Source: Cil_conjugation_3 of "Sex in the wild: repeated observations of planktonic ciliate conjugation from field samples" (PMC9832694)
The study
The authors collected seawater from the port of Heraklion and a coastal station in the Cretan Sea (Eastern Mediterranean) and examined the ciliates for conjugation, the sexual process in which two cells unite as a mating pair and exchange genetic material. Most samples were fixed and counted; some material was watched alive.

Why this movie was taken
The file has no descriptive caption. It is most likely one of several clips of a live Strombidinopsis sp. mating pair, isolated from a bucket sample of port water (September 2019) into a petri dish and recorded under a Zeiss stereoscope at 40× magnification. Unsure: which part of the observation this clip covers, and whether it shows that same pair. No stain or fluorescent marker is mentioned for the live recording, so colours should not be read as labels. Single panel; no clock or scale bar visible in the supplied frames; frame interval not stated. The paper does not identify the individual objects in view.

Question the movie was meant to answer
How do the cells of a living pair behave, in relation to each other and in their form and contents, while they are watched?

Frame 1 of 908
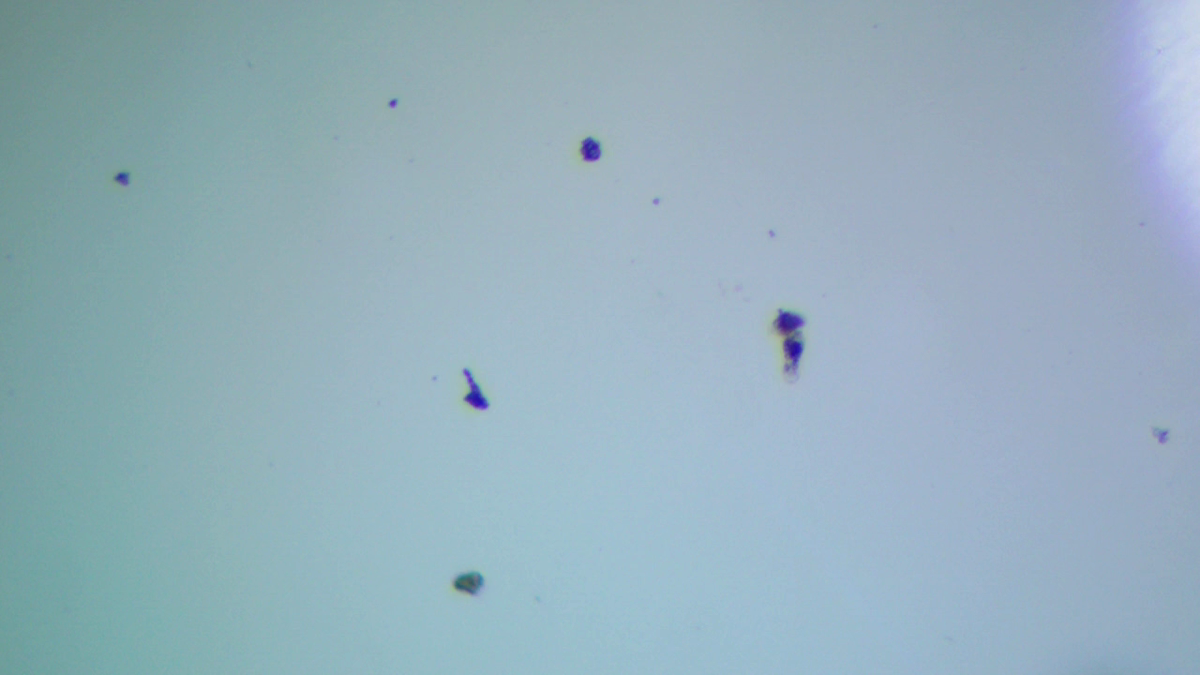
The system is probably a mating pair of Strombidinopsis, a large, naked planktonic choreotrich. Each such cell swims and feeds with a crown of membranelles, compound cilia ringing its oral end (PMC3154192), while rows of body cilia line its flanks. In ciliates generally, conjugation is sex without immediate reproduction: partners adhere and join their cytoplasm, their micronuclei undergo meiosis, and they swap haploid nuclei before separating (PMC7074782). Each then builds a new macronucleus, the working genome, from its zygotic nucleus. The partners must stay attached for hours while two sets of cilia propel one joined body, and feeding may be compromised. The recording asks how the living partners move, hold together and keep their shape and contents.

At the start, the likely pair is a two-part body with a narrow waist: a compact, broad, dense part is joined to a longer one that tapers to a pale, rounded tip. An earlier clip of the same dish shows the compact part swinging out into a long cone like its partner's, the two joined by their broad ends. It is therefore probably a whole cell seen nearly end-on, attached near the oral ends, rather than debris. A small point sits against its far side. The longer part's contents are uneven, dense near the junction and almost clear at the tip. In unstained cells, that density probably reflects food vacuoles or thick cytoplasm; nuclei and cilia are not resolved. One frame cannot show swimming.

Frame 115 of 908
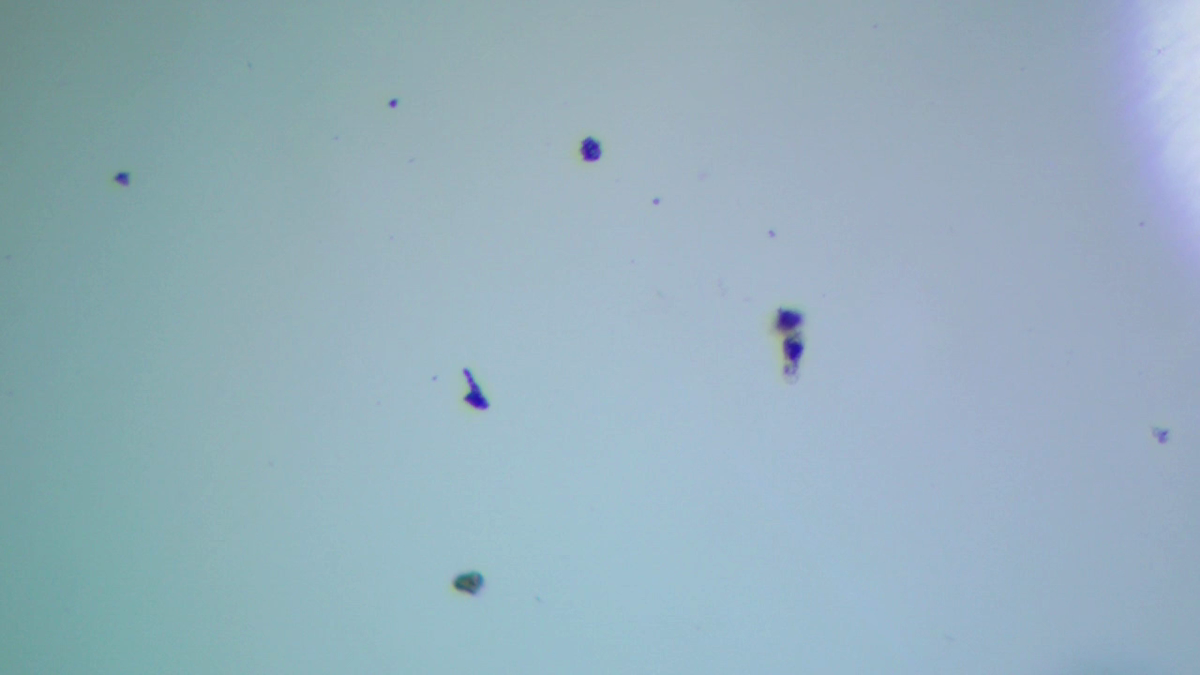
The likely pair does not swim off, but it pulls rhythmically along its own length: the joined body advances toward its free tip and draws back, about once every 20 frames, by roughly 4% of its length each time. The small point beside the compact member holds still through these strokes, so the pair is probably working against something that restrains it there. The longer member moves as a unit, its dense middle and tip in step, which argues against its own contraction as the cause; ciliary thrust on an elastic hold is more likely, though the cilia are unresolved.

The compact member also turns on the junction. It first reaches a pointed flank out to one side, probably its tapering rear seen at an angle, then jumps toward the small point near two-thirds of the interval and ends blunter and more block-like. The pale waist is clearer after that jump, which alone does not show that the partners are separating.

The longer member keeps its dense middle and clear tip, so its contents are not visibly being reorganised. One faint speck drifts past along a curved path while larger particles stay put, which hints at a local current.

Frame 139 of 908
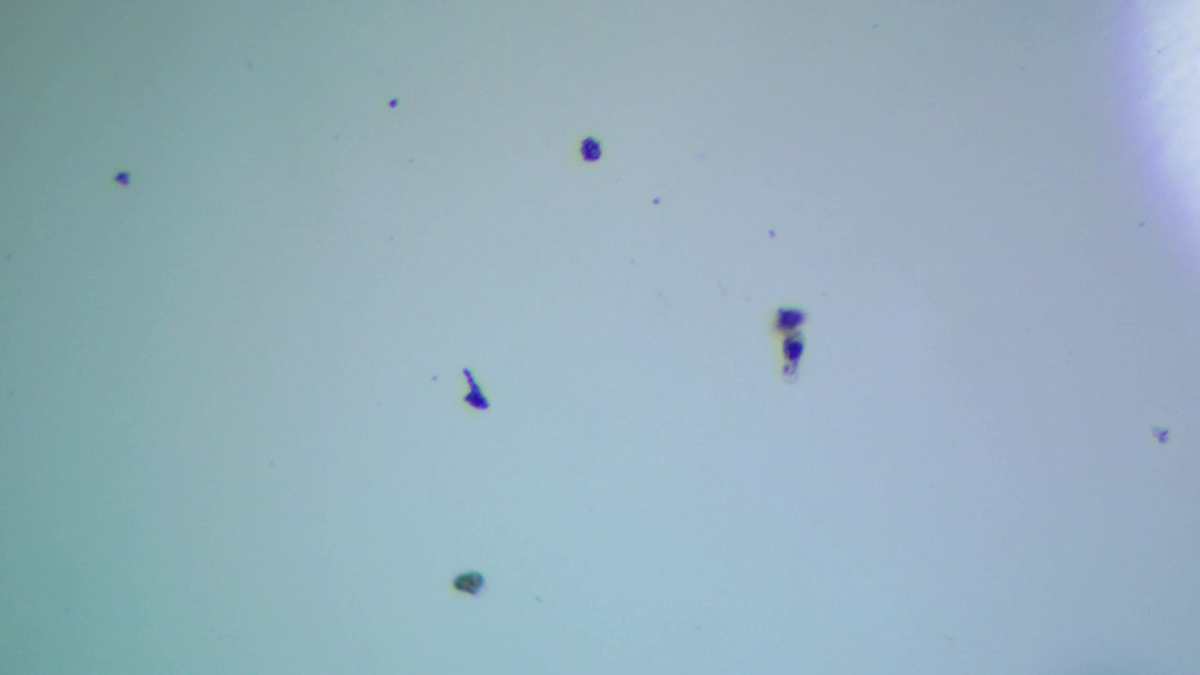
The likely pair makes another full pull along its length and stays held in place. The longer member advances and draws back by about the same small distance as before, and the compact member moves broadly with it, while the small point keeps its position.

On top of this shared stroke, the compact member keeps rocking on its attachment. Its outline passes from block-like to pointed on one flank, returns to block-like, then extends again toward that flank. This back-and-forth makes a reversible tilt or roll more likely than a lasting contraction, and suggests that the earlier change to a blunter shape was one phase of a repeated motion. The drive is probably ciliary beating against a body that is held fast, but cilia remain unresolved and brief flexing of the cell is still possible.

The pale waist does not widen progressively, so there is no sign of the partners separating. The longer member keeps its dense middle and clear, rounded end; the curved material within that end looks slightly sharper, but this is too small to count as cytoplasm moving. Nuclear exchange cannot be judged at this magnification.

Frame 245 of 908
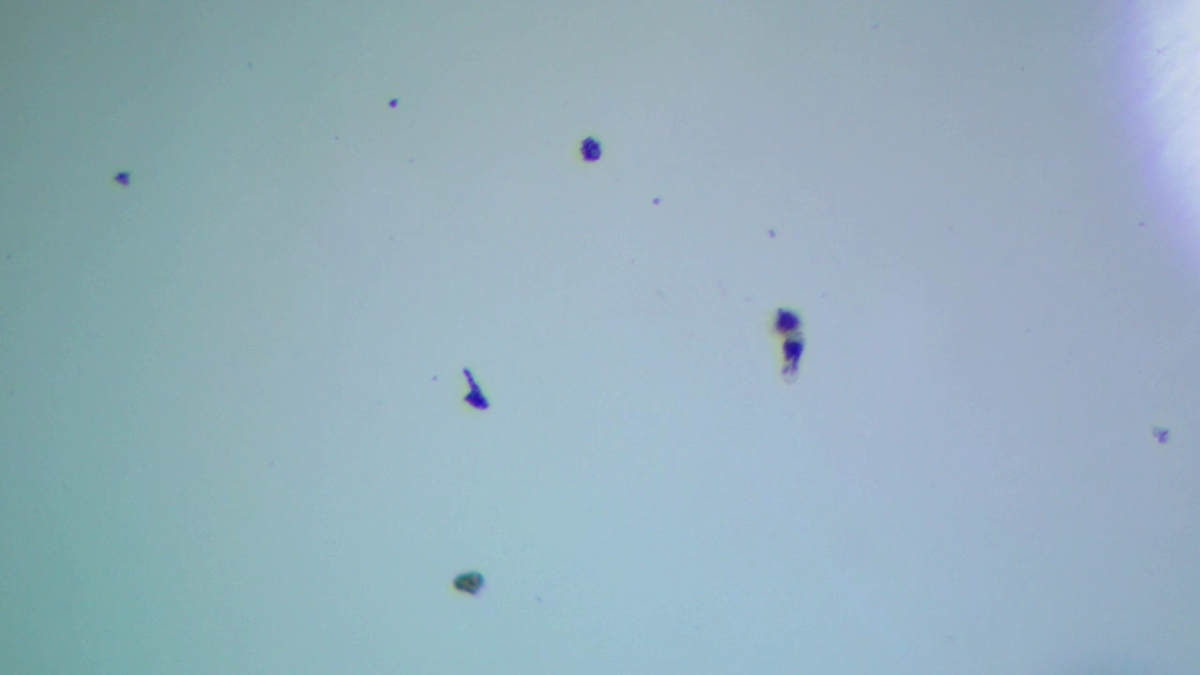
The likely pair remains joined and keeps up its regular pull along its length, still about one stroke every 20 frames, but now both members also change their appearance together. A partial roll of the joined body about its long axis would explain this most simply. The compact member gradually narrows from a broad block to a more rounded, diamond-like shape and sits slightly to one side of its partner. Over the same stretch the longer member loses the curved material in its clear end, and its dense middle comes to trail streaks toward that end.

The roll must be small or slow, because the dense mass stays on the same flank through several strokes; the strokes are therefore not turns of a spinning body. Cilia, which normally make a swimming ciliate spin, could both pull and twist a body that cannot travel, but they remain unresolved. Cytoplasm shifting within the longer member could also produce the streaks, so they are not proof of internal flow. The rounded tip stays intact and the pale waist persists, with no sign of rupture or separation.

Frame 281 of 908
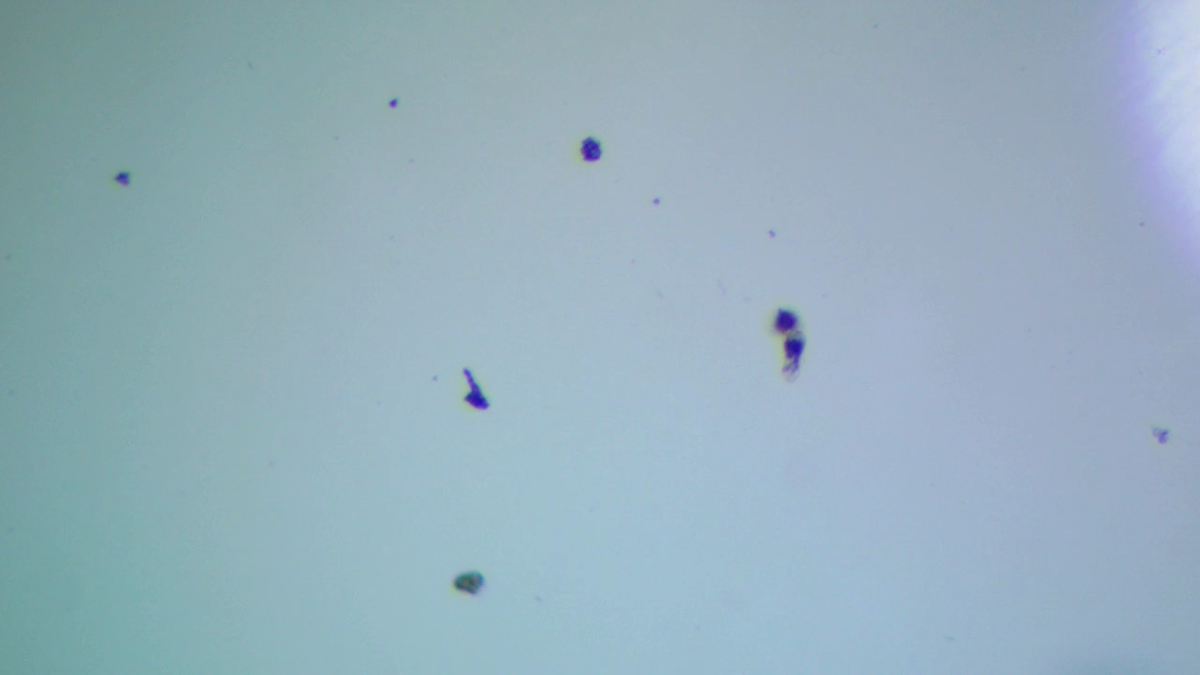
The likely pair stays attached and makes two more regular strokes along its length, while the small changes in both members fit the slow roll continuing. The compact member loses a little more of its angular outline, while the longer member's dense middle looks rounder and its trailing streaks become thinner. Contents packed off-centre would change this way as the cell turned, though some cytoplasm could also be drawing together. The differences are slight, so they do not establish internal flow.

As the compact member narrows, it leaves more of a pale, domed shoulder in view beside the junction, where a faint grey patch was already visible at the start. The "waist" is therefore probably at least partly the longer cell's own clear end, perhaps its oral region, rather than only a thin bridge between partners. That weakens the use of waist width as a measure of separation. The clear opposite tip is fainter but still enclosed, so there is no visible leakage or bursting.

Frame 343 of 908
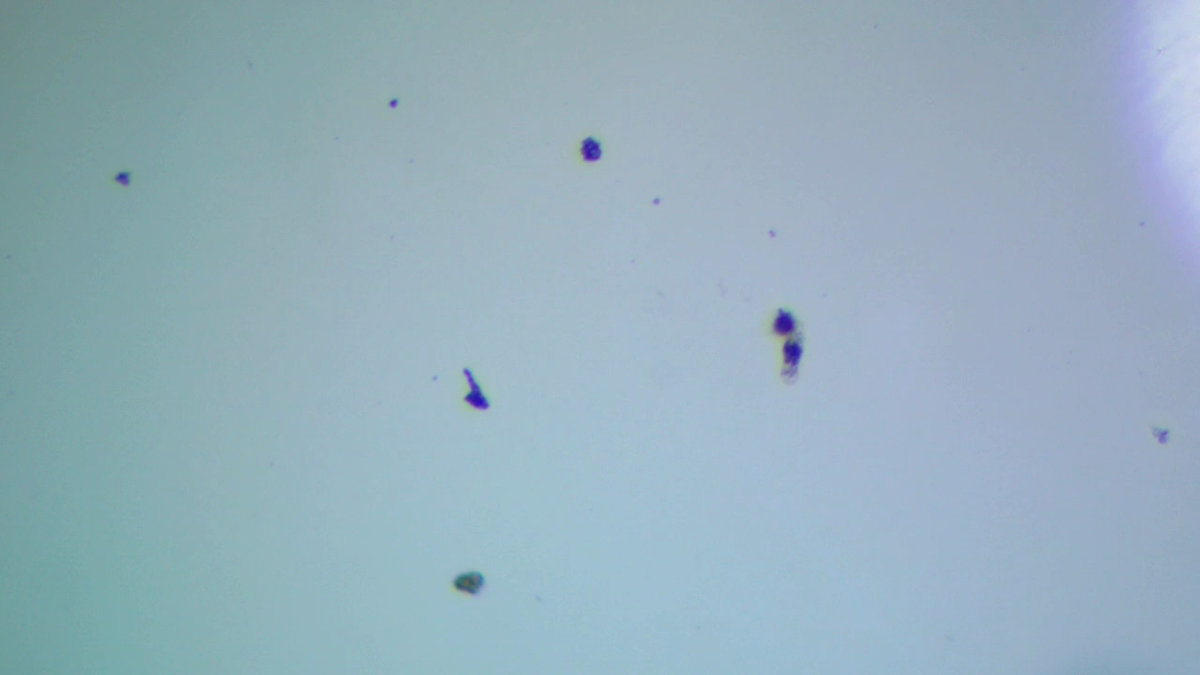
The likely pair stays attached and keeps pulling along its length, but its strokes begin to space out, from about one every 20 frames to one every 24 to 26. Near the end both members change their appearance together, and the slight shift of the whole body there is the crest of one of these strokes. The compact member becomes rounder, with a clearer small point at the end away from its partner. That point has kept its place while the body strokes back and forth, so it is more likely a particle or attachment stuck to the dish than the cell's own tapered end.

The longer member's dense middle lengthens and its streaks merge into a broader, mottled patch. A roll or tilt of the joined body explains these linked changes better than separate contractions. The dense middle's recent rounding has therefore reversed, which weakens the idea that its cytoplasm was drawing together.

The pale shoulder beside the junction now looks more speckled and less smoothly domed; a new view of the oral region could do this, though local surface damage is not excluded. The clear tip remains enclosed, and no material visibly escapes.

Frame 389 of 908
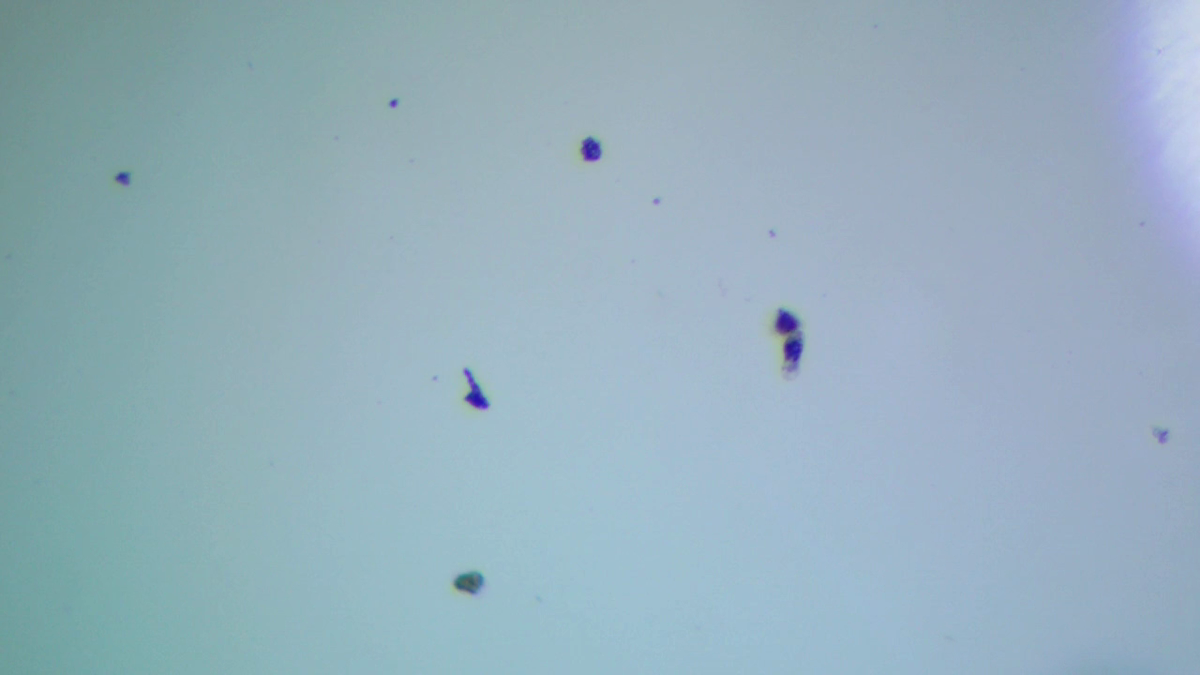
The likely pair stays attached and its strokes slow further, now more than 30 frames apart, while its joined body probably rolls or tilts back toward an earlier view. In the first third of the interval the compact member rises toward the small point, changes from round to angular, then only wavers, ending roughly triangular with its broad side against its partner. The point sometimes seems to run smoothly into this taper, but it does not follow the cell's movements, which still favours a stuck particle or attachment.

The longer member changes too: its dense middle shortens to an oval, the mottled patch behind it fades, and the shoulder beside the junction is again pale and smoothly domed. That recovery makes the surface damage I raised earlier unlikely and favours a change of view. The cell's clear end is now about a tenth shorter than at the start, as tilting would produce, though mild contraction or contents moving into it cannot be excluded. The clear tip remains enclosed. A slowing rhythm suggests weaker or less regular ciliary thrust against the hold, but cilia remain unresolved.

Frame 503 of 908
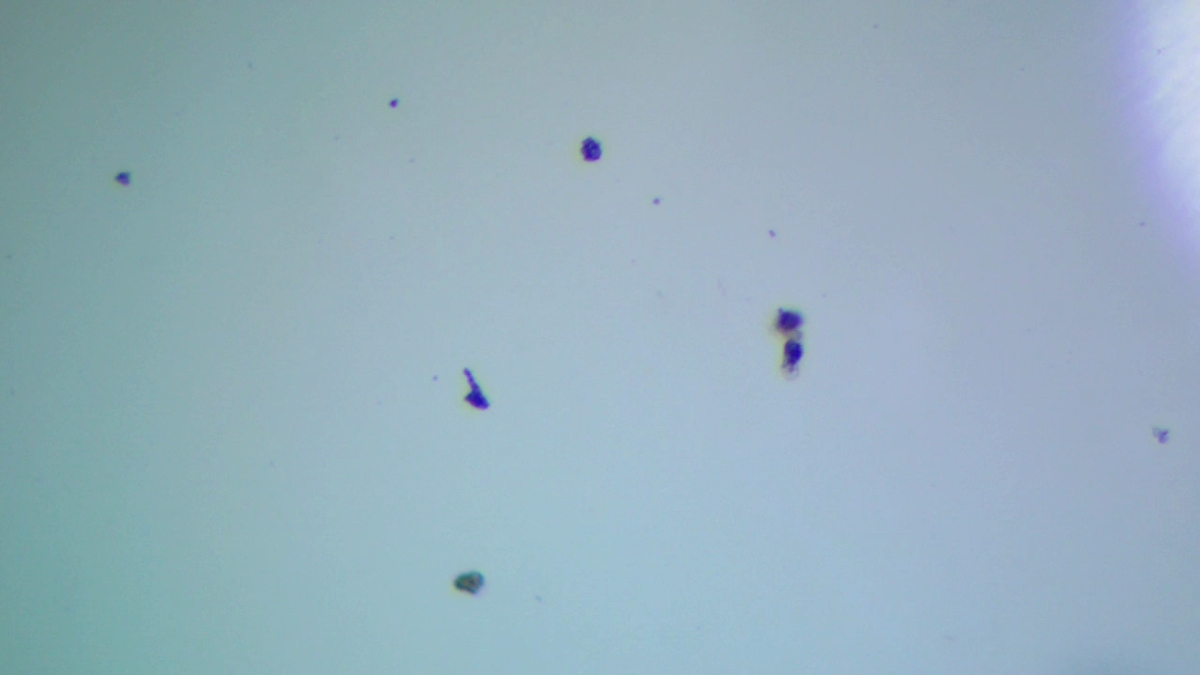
The likely pair stays joined and held in place, still stroking along its length but less regularly, at intervals of about 24 to 42 frames. The compact member turns on the junction again and returns to its earlier block-like view: it rounds up, broadens over about the first half of the interval, and then only wavers, with its broad side across the body's axis. A tilt or roll driven by unresolved cilia still explains this better than a lasting contraction.

The longer member's dense middle shifts slightly away from the junction early on and stays there, and its streaks reach into the clear end again. Its rounded tip does not shift outward with it and stays enclosed, so the clear end becomes shorter. Small bright spots now come and go within the dense middle. Off-centre contents seen from a new angle would look like this, though a small cytoplasmic shift is possible. The wider pale stretch between the two dense masses still holds the longer member's translucent shoulder, so it is not evidence of separation.

The compact member's small point now sits at a corner and barely moves as the body turns, again as a stuck particle or tether would.

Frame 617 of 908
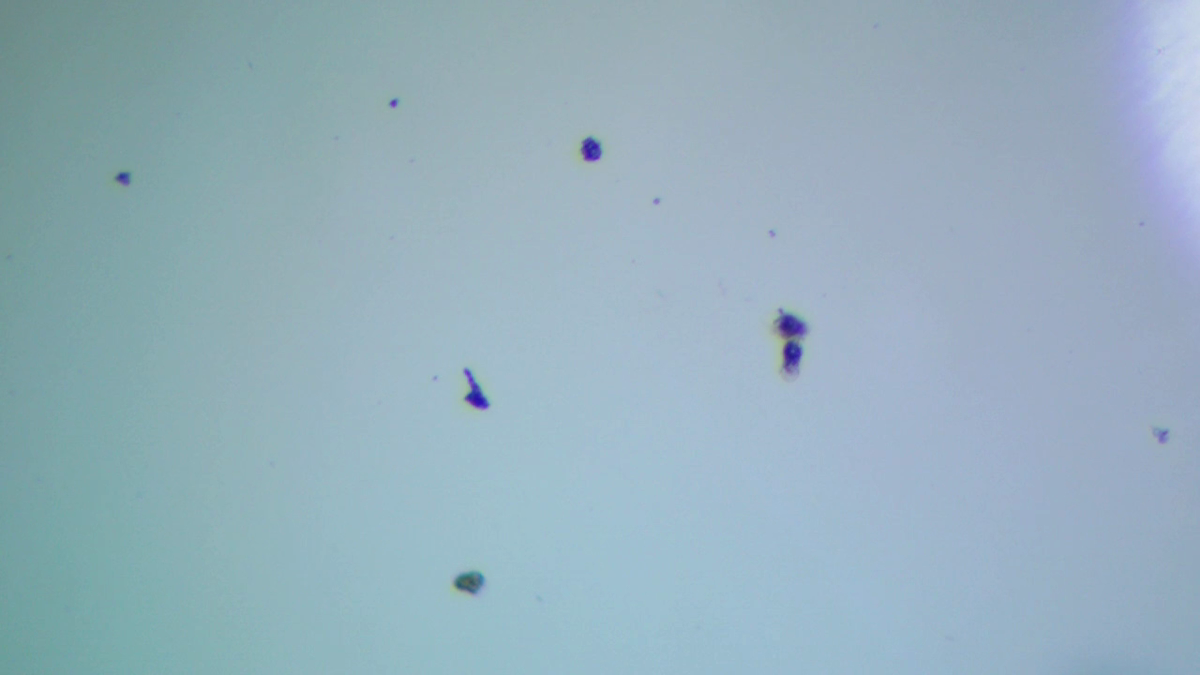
The likely pair stays joined and held in place while the compact member snaps closer to its partner, then turns on the junction. The approach is abrupt, taking only a few frames about a fifth of the way through the interval, and the compact member becomes rounder as it happens. It then stays nearly still while the longer member keeps making its small strokes, so the two are less tightly coupled than before, as a flexible junction would allow. At the end the compact member broadens into a lopsided wedge. The longer member's rounded tip hardly moves beyond its strokes, and its shoulder largely disappears from view. A sudden tilt or slip explains this without requiring tighter fusion, though a brief contraction could contribute.

The small point stays put as the compact body moves away from it, leaving a thin link. This strongly favours a stuck particle or tether, and such an anchor could explain why the pair cannot swim off. Fine projections now show on that flank; they may be membranelles or adhering debris.

The longer member's dense middle looks rounder, with a bright spot like those seen before, possibly a vacuole or an optical effect of the angle. Its clear end remains enclosed.

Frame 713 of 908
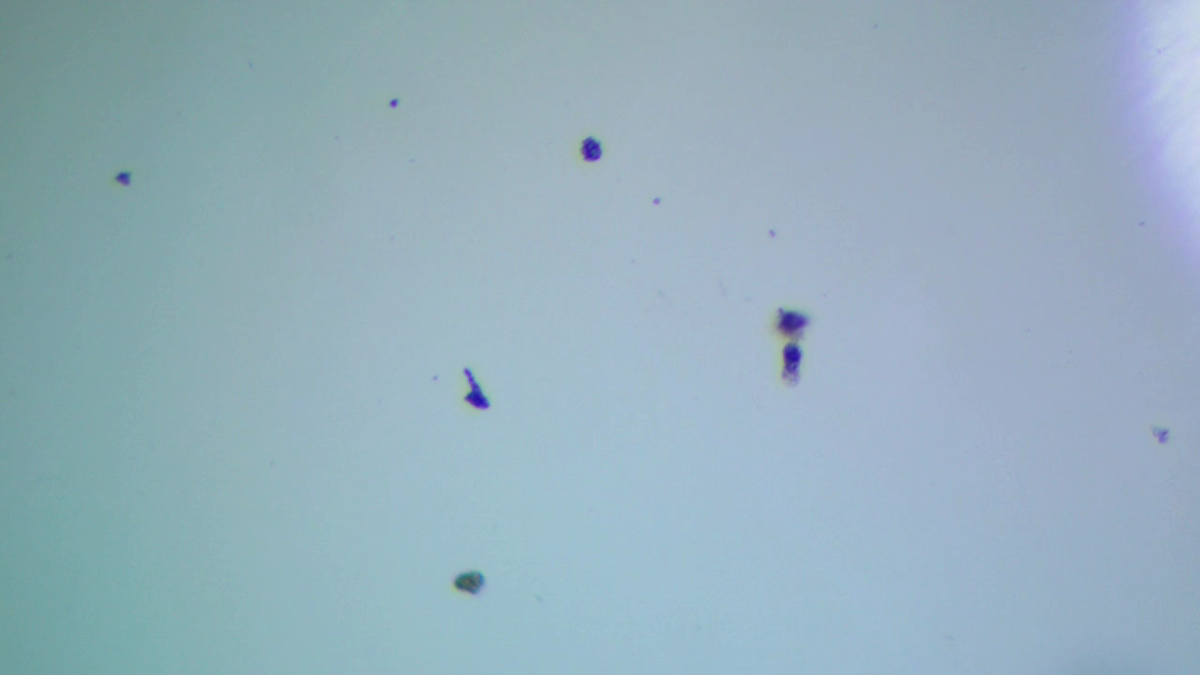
The likely pair's regular strokes die away, and instead the two members draw slowly apart. The longer member and its rounded tip move steadily away from the compact one, while the compact member swings back toward the small point. Their dense centres end about a quarter farther apart. A body tilting flatter into view could contribute, but the pale gap is also losing material, so the junction may be stretching.

The compact member meanwhile reaches its tapering flank farther out to the side, most strongly near the middle of the interval to three-fifths through, then pulls it back within a few frames and wavers between a rounder and a wedge-like outline. This is probably the cell's conical rear swinging in and out of the plane of view.

The small point keeps its position while both members move, which strengthens the idea of a tether there and argues against the longer member's tip being stuck to the dish.

Fuzzy, translucent material now lies against the compact member's side of the junction. The pale zone may therefore belong partly to that cell, not only to its partner as I suggested; an oral region is plausible, but membranelles are unresolved.

The longer member's bright spot fades and returns with the view, so a lasting vacuole is not shown. Its dense contents now look two-lobed, and its clear end stays enclosed.

